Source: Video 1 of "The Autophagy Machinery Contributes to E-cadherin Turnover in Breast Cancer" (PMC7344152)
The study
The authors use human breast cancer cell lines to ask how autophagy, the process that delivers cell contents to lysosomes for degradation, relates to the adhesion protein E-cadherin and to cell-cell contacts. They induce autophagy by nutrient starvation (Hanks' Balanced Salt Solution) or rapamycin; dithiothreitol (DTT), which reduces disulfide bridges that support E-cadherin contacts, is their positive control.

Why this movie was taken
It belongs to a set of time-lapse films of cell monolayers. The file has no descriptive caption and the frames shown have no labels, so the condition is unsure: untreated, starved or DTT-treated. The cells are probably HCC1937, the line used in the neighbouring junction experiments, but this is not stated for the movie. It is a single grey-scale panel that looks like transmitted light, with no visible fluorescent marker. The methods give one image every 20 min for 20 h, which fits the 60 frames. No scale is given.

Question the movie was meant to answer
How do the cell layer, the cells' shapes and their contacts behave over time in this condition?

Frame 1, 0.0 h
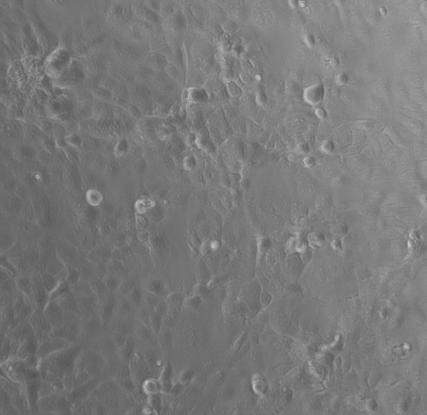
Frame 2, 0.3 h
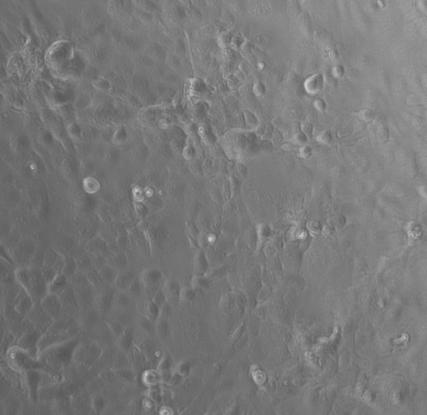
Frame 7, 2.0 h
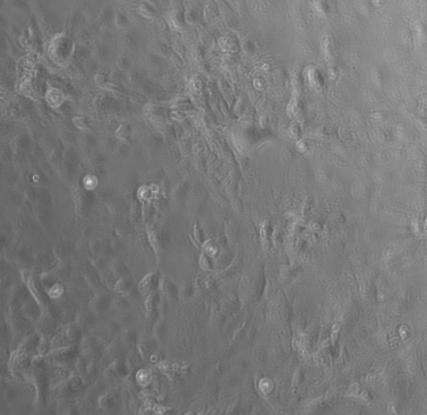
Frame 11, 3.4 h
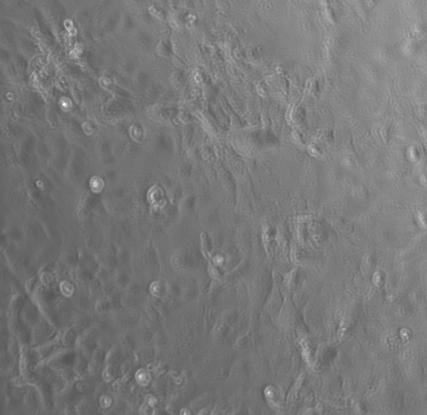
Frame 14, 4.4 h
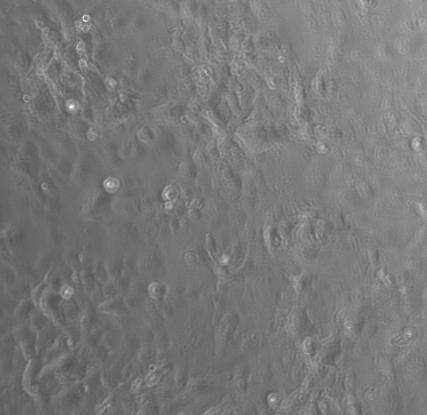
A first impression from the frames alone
Large smooth raised cells seem to share one route to collapse: long quiet phase, then fast break-up into beads. Seen: the upper-left ring is stable to 2.0 h, is a crescent at 2.7 h and is a string of bright bodies by 3.4 h. The central surface is stable for about 6 h, then is a mass of small similar-sized spheres by 6.8 h. The oval one is smooth until about 9.2 h, a crescent at 9.5 h and a bleb mass at 10.2 h. All three are clearly broader than most neighbouring cells. The notes describe these events separately. Inference: size or height may mark a special class, such as giant polyploid or senescent cells, small fluid-filled domes, or cells already being lifted, with a threshold-like failure of the cortex. The crescent could be one side of a dome caving in, or the cell rim contracting around a vacuole. Two later cup-shaped structures with dark hollows, right of the central clump and left of centre, resemble the pre-collapse stage but have not burst by 20 h.

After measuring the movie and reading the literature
Some large raised cells break into beads
Three large raised bodies in a breast-cancer cell layer, and one in a companion film, break into bead-like fragments within about 20 to 40 minutes, which looks like ordinary cell death: a normal-sized cell does it too, and four of the eight large bodies followed did not do it before filming ended.

What is untested comes first. The films carry no caspase, nuclear or membrane marker, the condition is not stated, and break-up rate by cell size was not measured. Death mode, single-cell identity in the main film and any link to starvation are therefore inference.

All 3 of 3 named break-ups are real. The ring becomes a crescent at 2.7 h and beads at 3.4 h. The central surface is smooth at 6.4 h and a field of spheres at 6.8 h. The oval becomes a bleb mass by 10.2 h. Fine texture rises locally from about 2-3 to 7 in the central body and about 3 to 9 in the oval, while two control patches stay below 3. The bodies are roughly 3.5-7.6 times the median watershed basin in Video 3, by eye and assuming equal scale.

The shared route is not supported. Only the ring holds its form, and its start is unseen; the central surface sharpens, fades and contracts, and the oval narrows for hours. The crescent appears in 2 of 3. In 5 main-film bodies the bright side faces left or lower left, as relief shading would give, though two other measured cells did not fit.

One companion film of two repeats the break-up. In Video 2 a tethered cell becomes a smooth ovoid for about 2 h, then a bead mass between frames 42 and 43. The texture trace does not mark that moment well. Retraction precedes the burst in 3 of 4 cases. I infer large cells that lose attachment and die in an apoptosis-like way, at about 70%; the broad central surface could be several cells.

Size does not mark a special class in what I counted. Of 8 large raised bodies followed, 4 burst and 4 did not by the film end, two of these being cups that appeared late. One normal-sized cell fragments too, and one granular patch in Video 2 had no raised precursor. This is a hand-picked list, not a census.

The paper passages say only that starvation and DTT disrupt the monolayer. Figure 2 and Supplementary Figures 1, 4 and 5 show no single-cell collapse. Filmed disintegration of giant tumour cells, with TUNEL and caspase-3 staining, is published after irradiation, and apoptotic fragmentation into bodies is well known. What remains is a marker-free 20-min view of four break-ups: real, but ordinary.

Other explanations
1. Special size- or height-defined class with threshold cortex failure: about 7%. For: 3 of 3 named objects burst. Against: those were picked because they burst. Of 8 large raised bodies followed in the three films, 4 burst (ring, central, oval, Video 2 giant) and 4 did not (main right cup f34-60, main left cup f50-60, Video 2 lower-left cell, Video 3 giant). The cups are censored by the film end, and the eight are not a full census. A smaller raised polygonal cell in main rounds and fades with no beads. 1 normal-sized cell fragments, and 1 granular patch appears in Video 2 at f21-22 with no raised precursor.
2. Fluid-filled dome or lifted multicellular patch: about 12%, mainly for the broad, faint central surface with its many beads. Against: the Video 2 analogue is a retracting cell. No z-stack or fluid dye, so untested.
3. Non-apoptotic lytic or necrotic blebbing: about 10%. Morphology cannot exclude it.
4. Focus, codec or drift artefact: about 1% for the bursts; shading probably explains much of the crescent and hollow look.

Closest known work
Nearest: PMC8334289 (opened by passages). Irradiated 4T1 polyploid giant cancer cells filmed dying, beginning at day 3 and fully disintegrated at day 5, with TUNEL and cleaved caspase-3 in some. Same: giant tumour cells disintegrating on film. Differs: irradiation, mouse line, 2-h sampling. Left as new: only the 20-min view of four break-ups in this data set, without markers.
PMC4490561 (opened by passages): apoptotic blebbing and protrusions giving apoptotic bodies, by DIC. Same: bead-like fragmentation. Differs: mainly monocytes and T cells; it says beaded apoptopodia were not found in squamous epithelial cells, so that name should not be used here.
PMC10739852 (opened by passages): breast giant cells scored alive or dead by nuclear size under drugs. Passages read do not describe this collapse.
PMC10563152 (abstract in search only): label-free detection of apoptotic bodies.

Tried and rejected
Measurements that went against my reading or failed: fine texture is not a clean clock in the Video 2 and Video 3 cells, being high before collapse, and it dips to 4.6 at Video 2 f45 after the visible burst. The unsupervised search missed the oval and the Video 2 giant, and most hits were rounding cells, debris or refocus, so it gives no rate by size. Shading direction did not fit for the small cell and the Video 2 cell. Bead-size uniformity was not measured. My earlier statement that the Video 2 burst fell between f42 and f44 is narrowed to f42-43.

